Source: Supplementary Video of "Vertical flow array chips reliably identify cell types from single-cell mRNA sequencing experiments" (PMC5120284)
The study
The authors build a vertical flow array chip, a 1-mm square of PDMS with 100 microchambers (10 by 10) packed with mRNA-trapping beads. Each microchamber has a through-hole a few micrometres wide, designed for cell capture. They use it to measure gene expression in single human THP1 monocytic cells, untreated or induced with PMA to become macrophage-like, and develop a statistical method to evaluate cell typing.

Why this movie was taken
The caption says only "Supplementary Video"; from the methods and the frames, it most likely shows the cell-loading step. Cells stained with the green dye Vybrant DiO are added in PBS above the chip, and a pump applies negative pressure to its rear side. Fluorescence microscope with CCD camera, single greyscale channel; small bright white spots are labelled cells. The grid of dark discs is the microchamber array (75 µm diameter, 125 µm spacing). Whether these cells were PMA-treated, when the pump starts, and the frame interval are not stated.

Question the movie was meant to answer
How do suspended cells behave on the chip under suction, and where do they go over time?

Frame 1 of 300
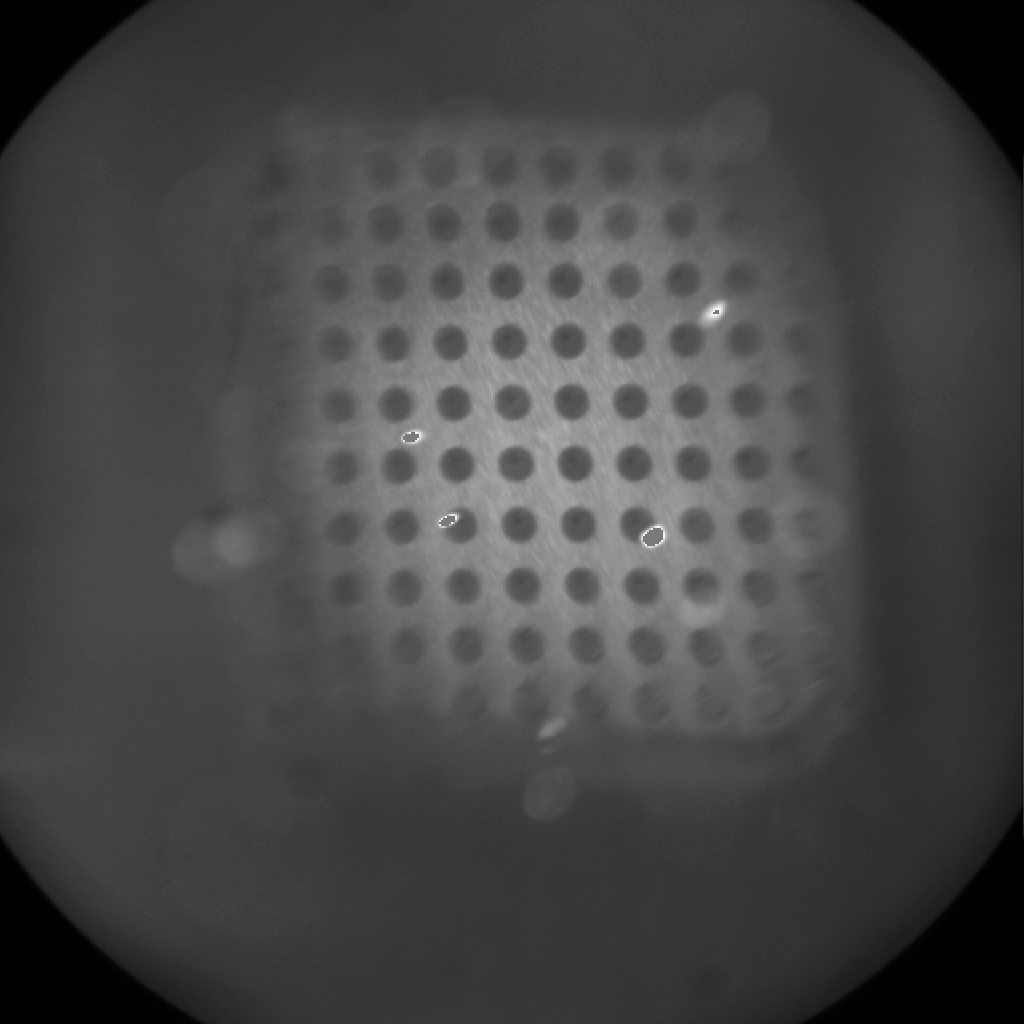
THP1 cells, human monocytic leukaemia cells that normally grow unattached, are suspended in PBS above an array of bead-packed microchambers. DiO, a lipophilic dye, sits in their membranes, so it reports where cells are, not whether they have become macrophage-like. The cells have no swimming machinery, so their travel should depend on settling and fluid drag. Suction from behind the chip should draw PBS through each chamber's narrow hole. A THP1 cell, typically 12–15 µm across, is too wide to pass easily, so it should lodge there and, by partly plugging the hole, divert flow toward open ones. In the full assay, lysis then releases mRNA onto the beads below. The movie probably tests the capture step: whether drag brings cells to the holes and holds them.

At the start, the array is almost empty. Four bright cells or small clumps lie near the chip surface, two between chambers and two at chamber rims, none clearly centred on a chamber. Their grey cores are probably detector saturation, and glare enlarges them, so single cells and doublets cannot be separated. The faint, broad discs are probably cells well out of focus, still higher in the fluid. One frame cannot show whether suction is on or whether the rim cells are held.

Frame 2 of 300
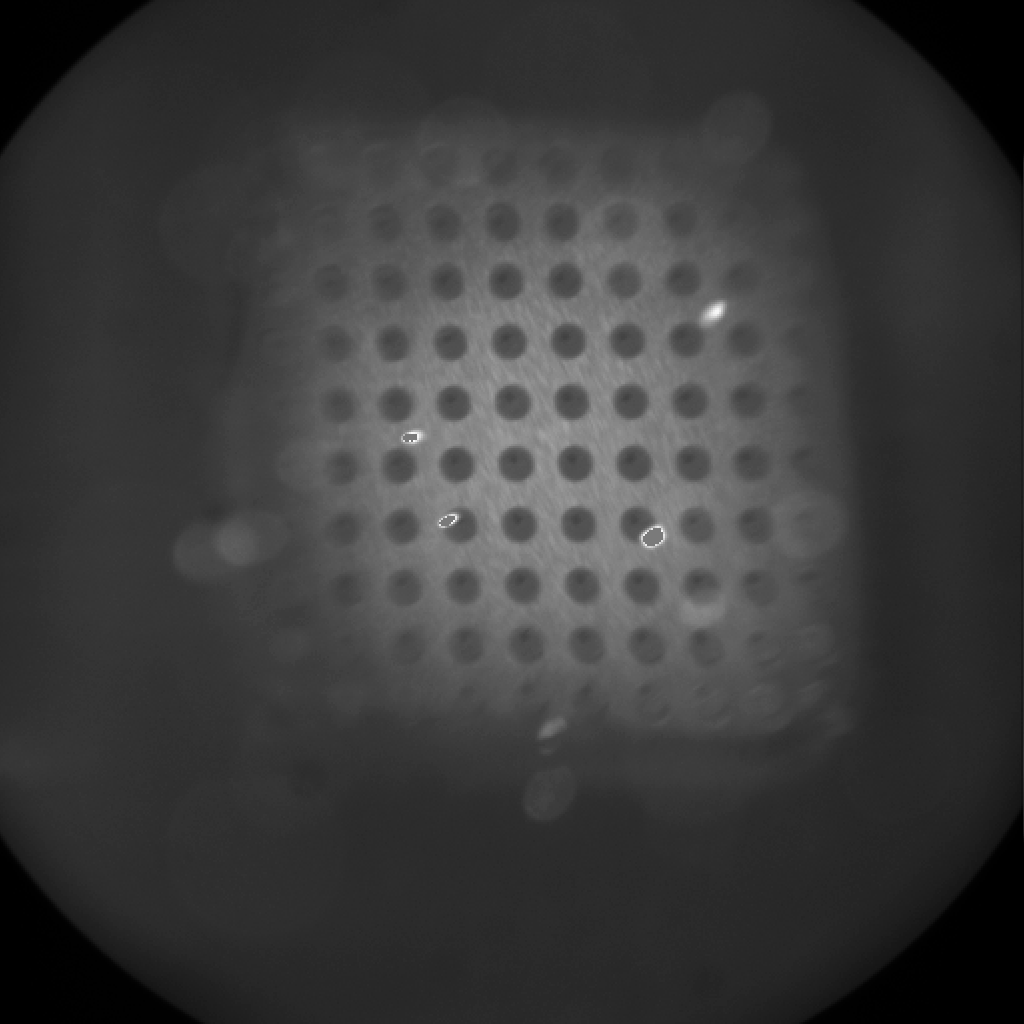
The labelled cells did not move over this interval. All four keep their places, two between chambers and two at chamber rims, so either suction is not yet pulling on them, they already rest on or stick to the surface, or the interval is too short to show drift. The two rim cells have not been drawn toward a chamber centre, so nothing here shows capture at a hole.

The whole field is dimmer, and the cell by the upper-right chambers has lost its saturated core. A drop this widespread probably comes from illumination, exposure or less stray fluorescence from the fluid above, rather than from cells losing DiO, which is held in their membranes.

The larger faint discs also stay in place. I earlier read them as cells high in the fluid, but that is now less secure: they could equally be cells stuck out of focus or dirt in the light path, and only later movement would tell.

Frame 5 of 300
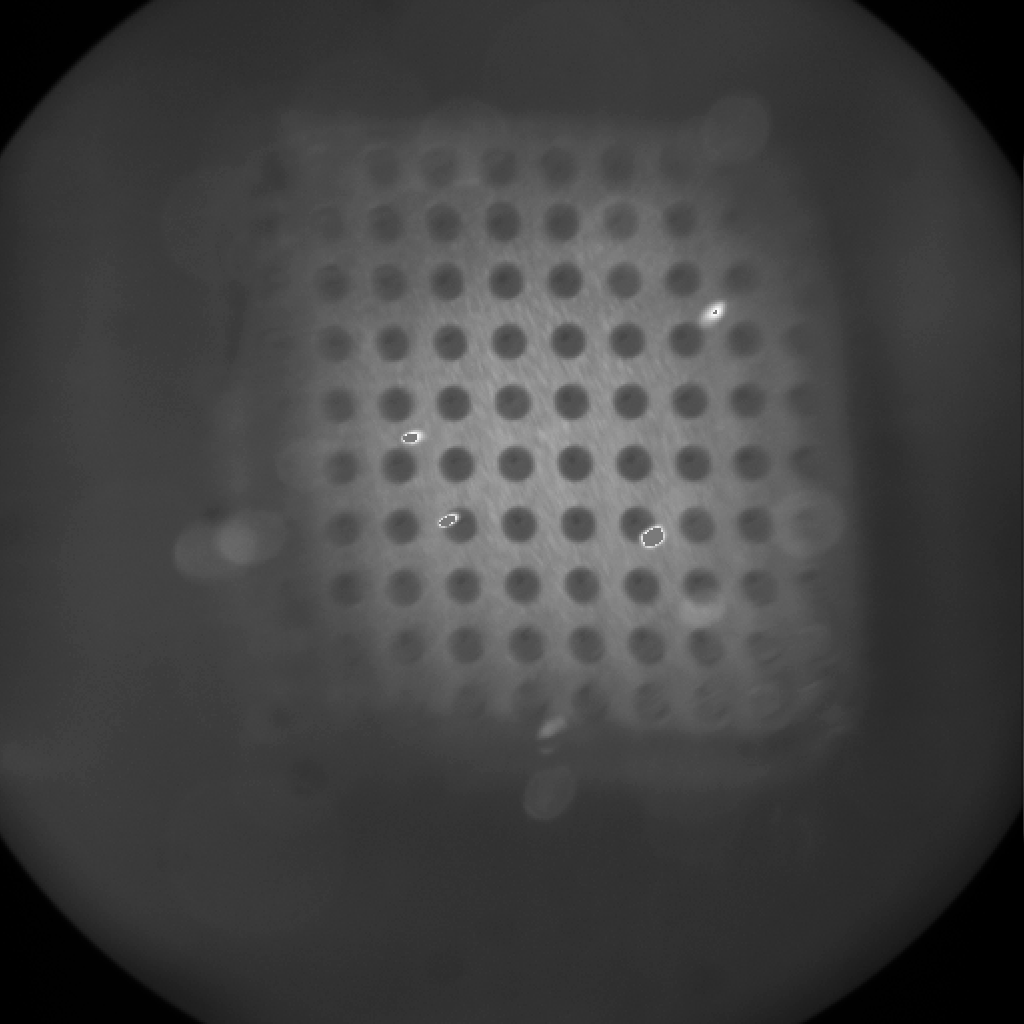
The four bright cells are still stationary, so no capture has happened yet. The two at chamber rims have not slid toward a chamber centre, and the two between chambers have not drifted. Staying put over several frames makes free suspension less likely for these four. They probably rest on or stick to the chip, out of reach of any flow strong enough to move them, but a pump that is still off would look the same.

The diffuse glow has risen again, most clearly around the array's margins, where more edge chambers now stand out as dark discs, and the cell by the upper-right chambers has regained a small saturated core. This reversal argues against DiO loss or bleaching as the cause of the earlier dimming. Changing illumination could explain it, or stained cells high in the PBS could be adding blurred light, but no new cell has come into focus.

The faint discs also hold still, which weakens my first reading of them as freely suspended cells.

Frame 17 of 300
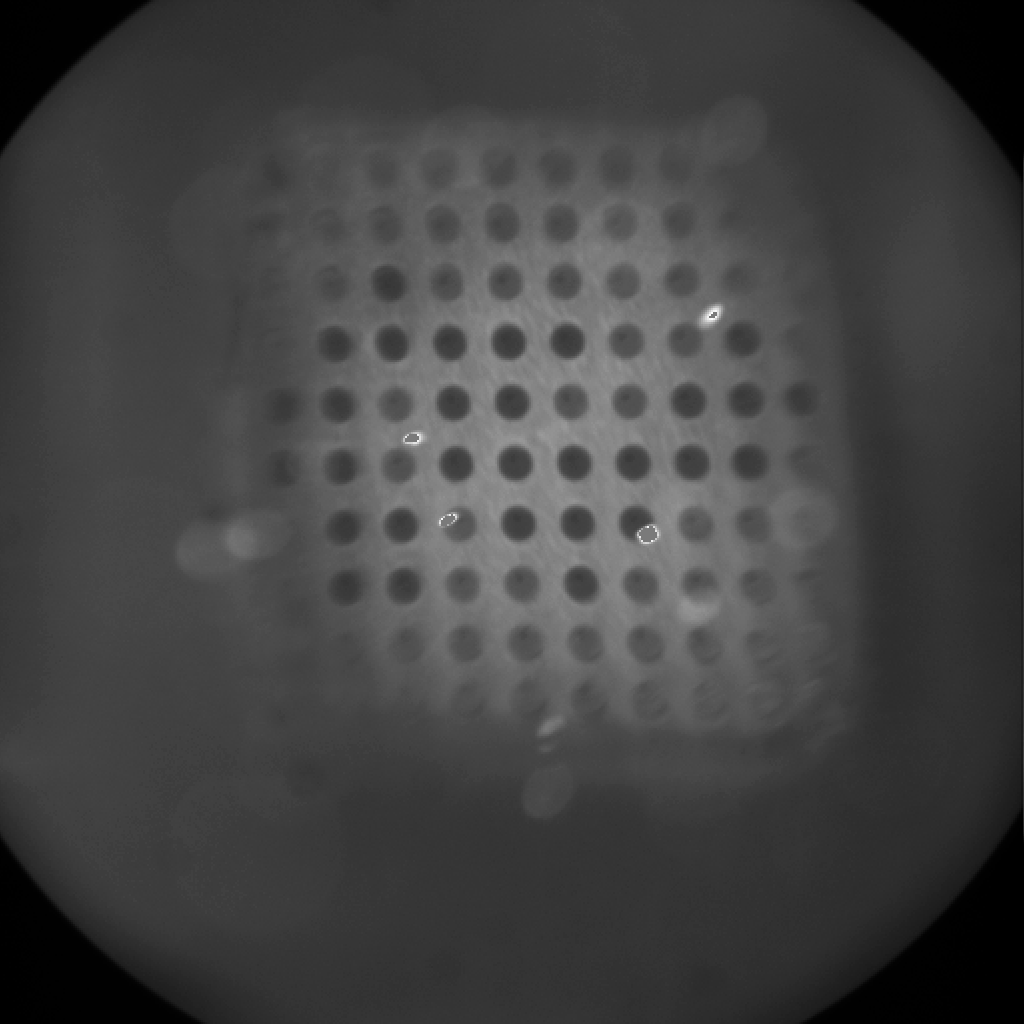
The chambers are now switching state one at a time, the first sign that suction is probably reaching the chip. About thirty have turned distinctly darker, beginning near the array's left edge and spreading through the middle, while many neighbours stay pale. A lighting change would not pick out individual chambers. Each bead pack is more likely changing its contents separately: PBS may be replacing trapped air and reducing scatter from the beads, or suction may be draining liquid. The movie cannot separate these. Darkening is not capture, since no labelled cell has arrived at these chambers.

The cells barely respond. Three essentially keep their places relative to the array, but the large cell or clump at the lower-right rim has crept several micrometres toward its chamber's centre, and that chamber has darkened. Local inflow may be tugging it, though such a small shift is weak evidence. The other rim cell has not moved inward, and its chamber stays pale.

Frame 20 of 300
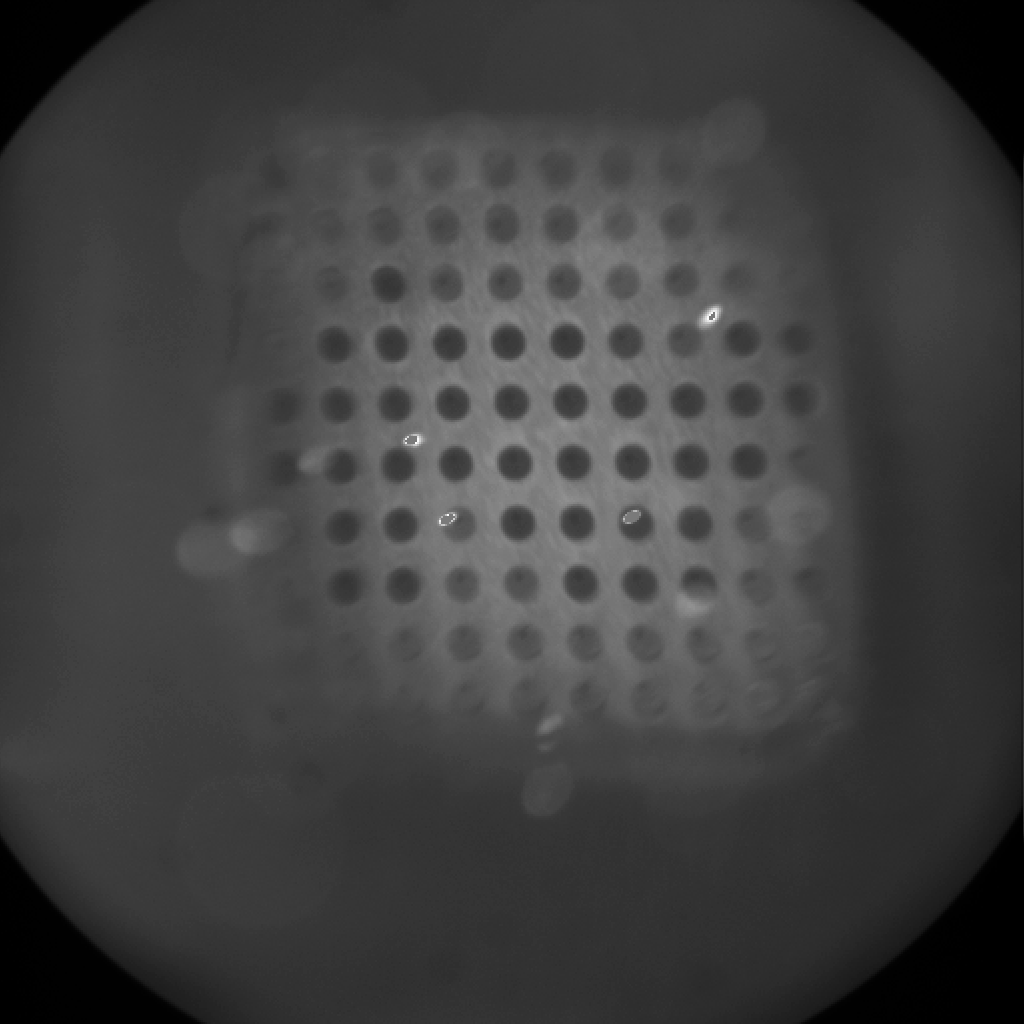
Suction is now probably pulling cells into chambers, with the first likely capture. The large body at the lower-right rim came apart into two labelled pieces, so it was probably a doublet or clump. One piece jumped roughly 50 µm across its already dark chamber within a single frame, then stayed near the middle, slightly off-centre, where small dark spots in neighbouring chambers hint at the holes. A fast move followed by a stop fits drag carrying a cell until it lodges, though the hole itself is hidden beneath the cell. The dimmer piece was left just inside the rim for that one frame, then vanished in the next; it may have been swept away, drawn in, or joined the first.

Seven or eight more chambers have darkened, filling gaps in the central rows. The other rim cell stays put beside its still pale chamber, so darkening may mark where flow is established. Flow alone is not enough, however: the left-hand cell between chambers did not move when the chamber below it darkened, probably because it adheres to the PDMS or lies outside the strong inflow. A new blurred object near the left edge could be an arriving cell.

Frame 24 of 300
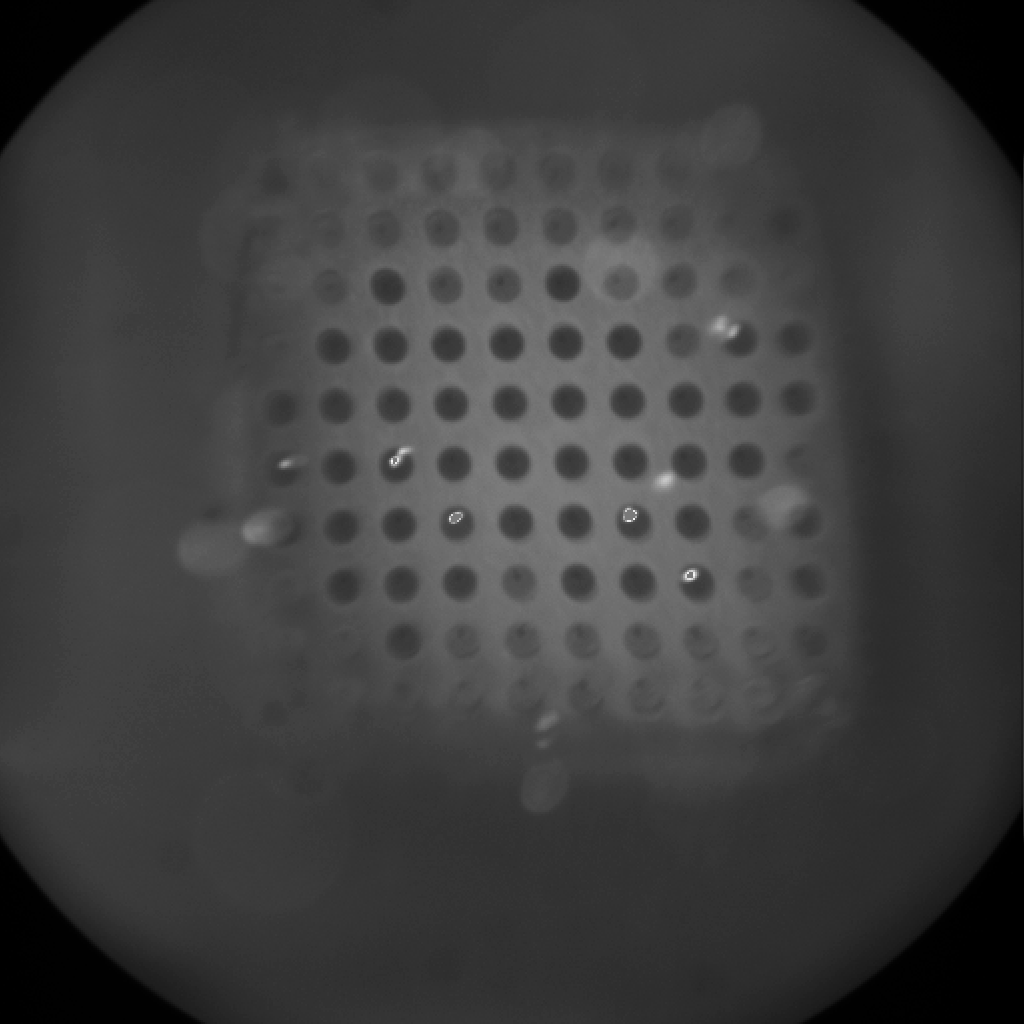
Suction is now carrying THP1 cells into chambers one after another, and chamber darkening tracks it closely. The left rim cell, motionless beside its pale chamber until now, stretched into a streak and moved inside as that chamber darkened, then stopped, which strongly suggests that darkening marks the start of flow. The upper-right cell or doublet is leaving its pale neighbour for the dark chamber beyond, as two blurred spots.

The left-hand cell between chambers crept, then was drawn into the dark chamber below, trailing a tail that may be motion blur or a second cell. My suggestion that it adhered or lay outside the inflow was wrong, or held only briefly.

A blurred body at a lower-right chamber sharpened as it moved inside, so it was a cell descending from the PBS; another is sharpening between chambers. Several other faint discs remain fixed and ambiguous. The cell captured earlier holds its place, and cells stop at a similar off-centre point, probably over the holes.

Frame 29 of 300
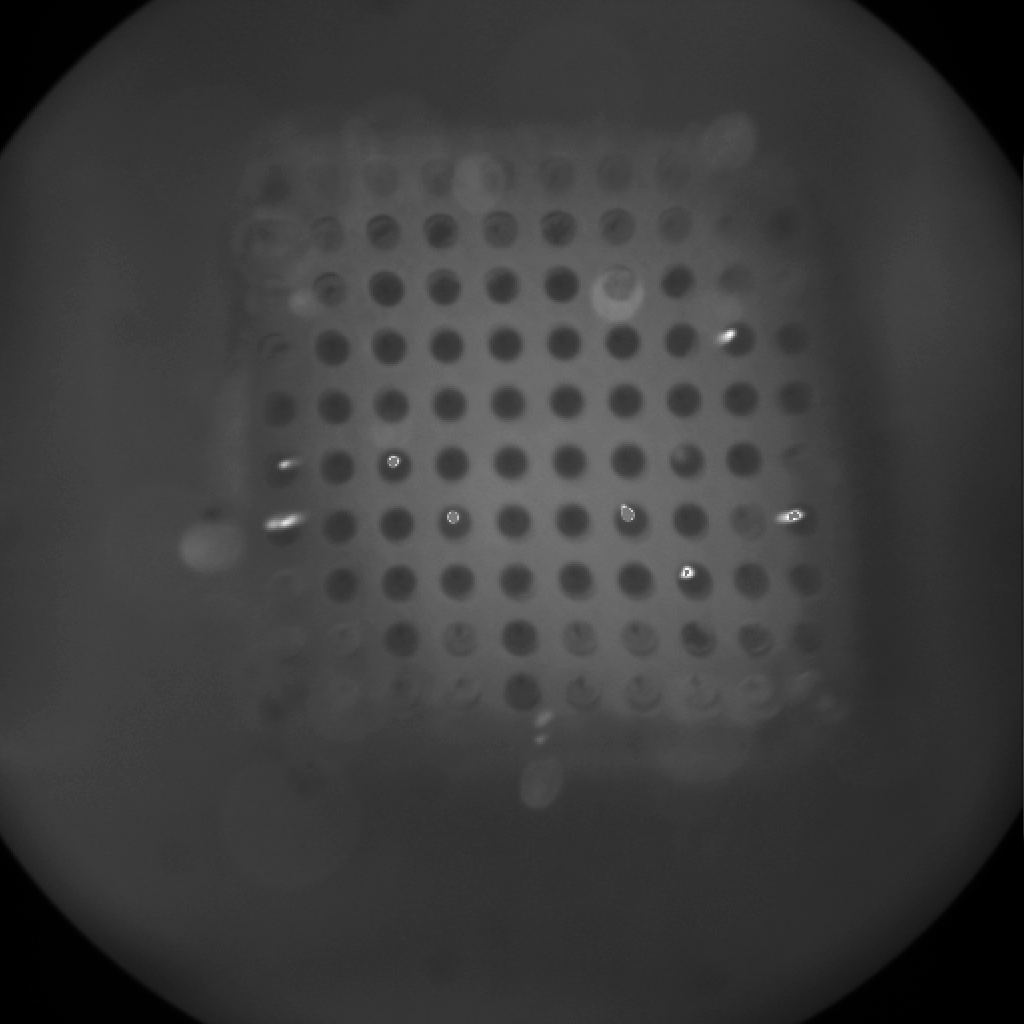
Suction is still bringing THP1 cells into open chambers, but capture is not always permanent. The cell between chambers on the right side streaked into the adjacent dark chamber in about two frames and stopped briefly. It then faded into a broader, dim patch while the cells held in other chambers stayed sharp. It was probably pulled out of focus, into or through the hole; dye spreading from a ruptured cell is possible, but single-step bleaching is unlikely to enlarge the signal.

The blurred cell near the right edge hung between a pale chamber and a dark one, then sharpened as it slid into the dark one, again linking darkening with inflow. A left-edge cell likewise came into focus at its chamber. The upper-right pair now appears as one elongated body, perhaps two cells at one hole.

About a dozen more chambers have darkened, mostly in the upper and lower rows. The broad disc near the upper right is shrinking and drifting toward a dark chamber, so it is probably a descending cell, reviving my first reading for this one.

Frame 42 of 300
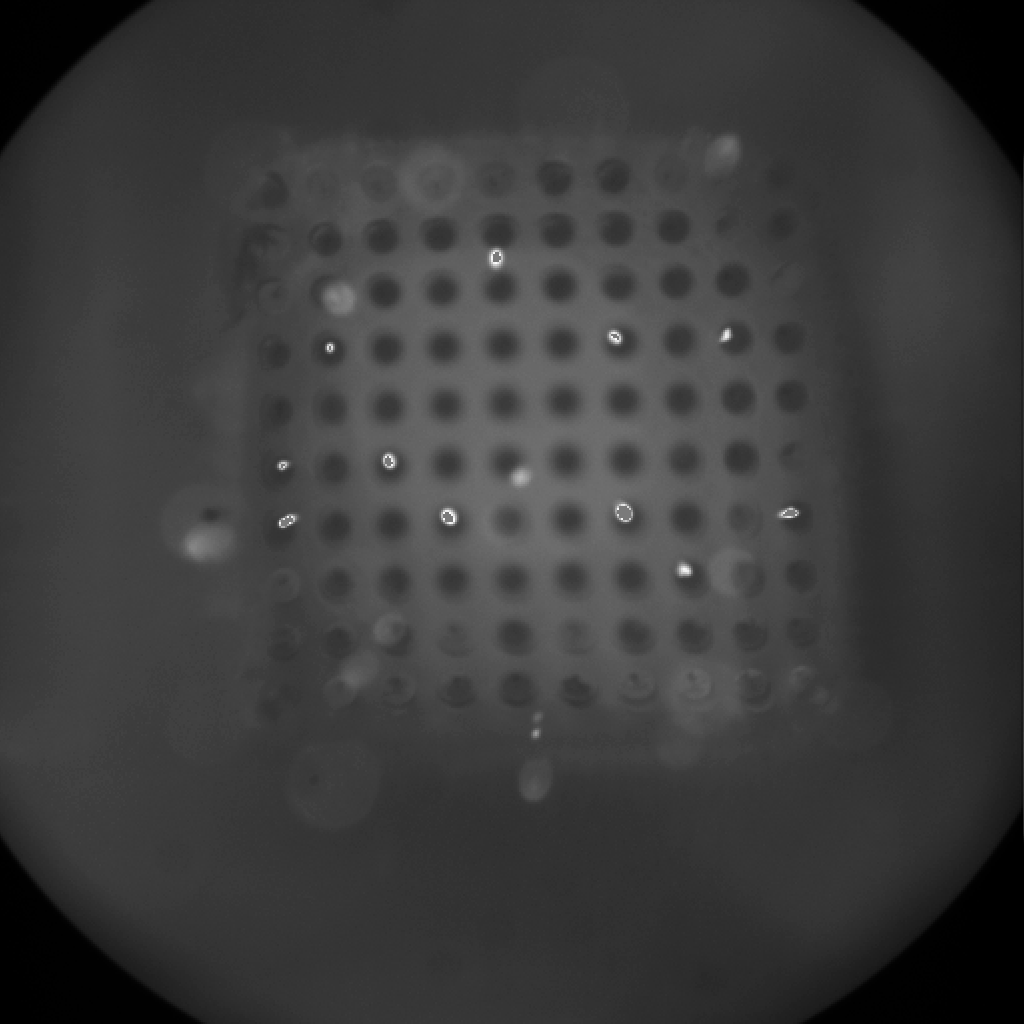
Suction is now delivering a stream of THP1 cells from the fluid above the array. The broad disc near the upper right shrank, sharpened and entered a dark chamber in the fourth row, confirming that it was a descending cell. A blurred body near the left edge did the same one chamber in from that edge. Both then held still, as expected for cells lodged at holes. More blurred cells are converging on the array, including one that passed a chamber in the second row and is now between it and the next.

Two other cells came down beside occupied chambers but did not join the cells held there. The upper-right one slid past its occupied neighbour, darted into the open fifth-row chamber below, showed for one frame as a dim patch and was gone. The left one streaked to the rim of the open sixth-row chamber next door and vanished within a frame. Inflow at an open hole therefore seems to outcompete a plugged one, but neither cell lodged; both were probably drawn through, though rupture would look similar.

The dim patch left by the earlier fading cell has almost gone, favouring material drawn down or through its hole over a cell still held there. More outer chambers have darkened, so inflow is probably spreading. Several bodies outside the array barely move, perhaps because no holes draw fluid there.

